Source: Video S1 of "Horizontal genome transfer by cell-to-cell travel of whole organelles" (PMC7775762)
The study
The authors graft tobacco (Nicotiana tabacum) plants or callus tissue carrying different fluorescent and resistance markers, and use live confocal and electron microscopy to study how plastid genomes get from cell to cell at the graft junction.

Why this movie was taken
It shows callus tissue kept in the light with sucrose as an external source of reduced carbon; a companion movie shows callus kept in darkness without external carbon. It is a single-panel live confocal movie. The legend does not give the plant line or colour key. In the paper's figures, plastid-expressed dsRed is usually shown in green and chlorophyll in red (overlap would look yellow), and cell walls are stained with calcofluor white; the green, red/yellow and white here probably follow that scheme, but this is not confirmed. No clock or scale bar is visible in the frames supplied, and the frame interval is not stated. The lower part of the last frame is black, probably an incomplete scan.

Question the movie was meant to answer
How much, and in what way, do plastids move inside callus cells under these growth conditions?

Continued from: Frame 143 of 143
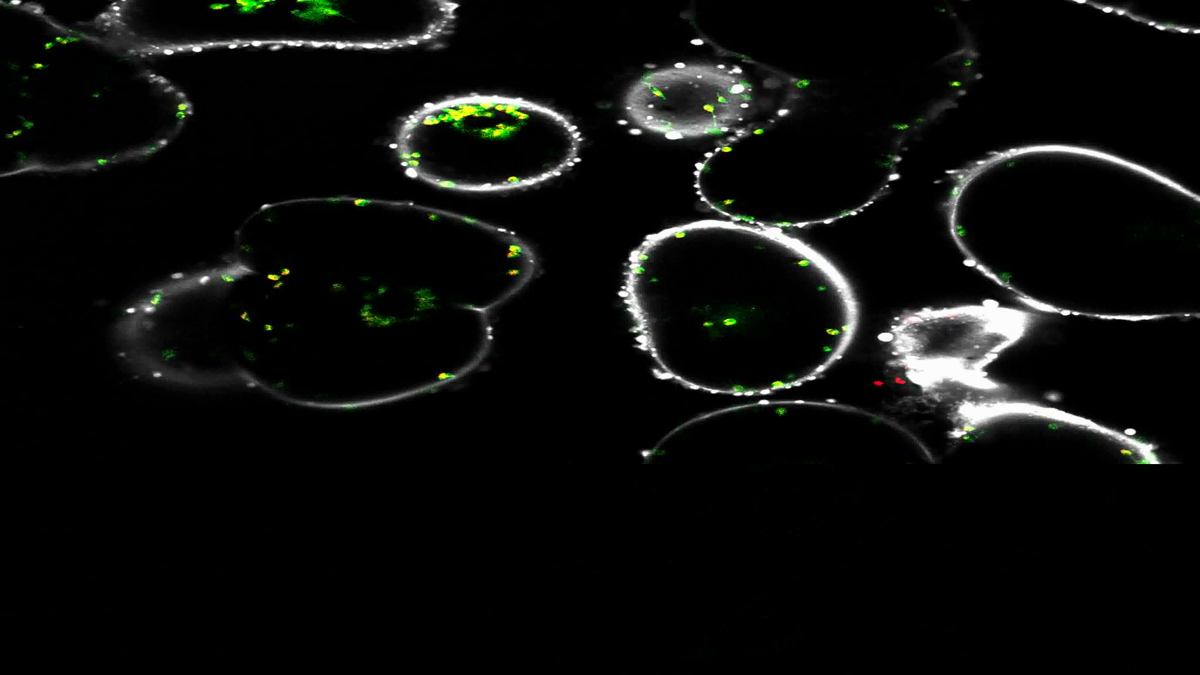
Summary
These callus cells hold their plastids in two settings: a thin cortical layer under the wall, and interior clusters, probably around nuclei. In other plant cells, myosin on actin moves plastids; neither is labelled here. Times are frame numbers because no clock is shown. At frame 1 most plastids carry the presumed dsRed marker, with uneven chlorophyll. Through frame 143, most cortical plastids keep their spacing while interior ones jostle. In the thick-walled central cell, two compact plastids stand clear of the diffuse patch by frame 37. Their gap widens until about 55–61, narrows to its least near 118 and widens slightly by 142; they never touch, which fits confined wandering. A thin extension from the patch lasts from frame 1 to about 127. The lowest pair's cluster slides sideways by about one plastid width and loses about half its marker signal, twice the loss across the field, so plastids are probably leaving the plane. Walls shift together by less than a plastid width, too little to explain plastids moving relative to one another. No plastid visibly crosses a boundary.

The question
Largely answered for this condition. In light with sucrose, plastid movement is real but modest: interior plastids shift by about one plastid width or less, and most cortical plastids stay parked. Frames 37, 55, 118 and 142 show this best in the thick-walled central cell. After 36 frames, about 82% of plastids still have a plastid at the same place. One plastid near the upper wall of the large cell below moves farther, about two and a half diameters between 37 and 142. In the dark, carbon-free companion movie the same count is about 59%, and whole interior clusters disperse, so plastids there move visibly more. Neither movie states its frame interval, and light and carbon were changed together, so neither a speed nor the separate effect of each can be given. Movement in depth is also under-reported.

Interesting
First, that plastid near the upper wall of the large cell moves steadily toward and along the wall (frames 55, 91, 127, 142), beyond the shared drift. It could be transported along actin or in a slowly moving strand. Fairly sure of the motion, unsure of the cause. Test: timed z-stacks with labelled actin, with and without latrunculin B.

Second, a marker thread forms or comes into view in the small, diffusely dye-stained body, joining a plastid to a marker patch from about 61–73 and lasting to 142; another plastid there has a tubular loop from the first frames. These are probably stromules. The body may be a dying cell, or a living one whose wall was cut nearly face-on, which would show cortical plastids from above. Stromules in Nicotiana benthamiana extend along microtubules, and disrupting actin stops stromule-directed plastid movement [PMC5815851]. Sure of the thread, unsure of the cell's state. Test: a viability dye and z-stacks of the same cells, with oryzalin or cytochalasin D.

Third, several plastids, notably the left group in the lobed cell, shift toward chlorophyll relative to the plastid marker between frames 1 and 142: the marker falls by nearly half there, chlorophyll by about a fifth. Marker bleaching is likeliest; depth change or marker loss could also contribute. Fairly sure of the shift. Test: raw-channel ratios at different laser doses, compared with an unexposed field.

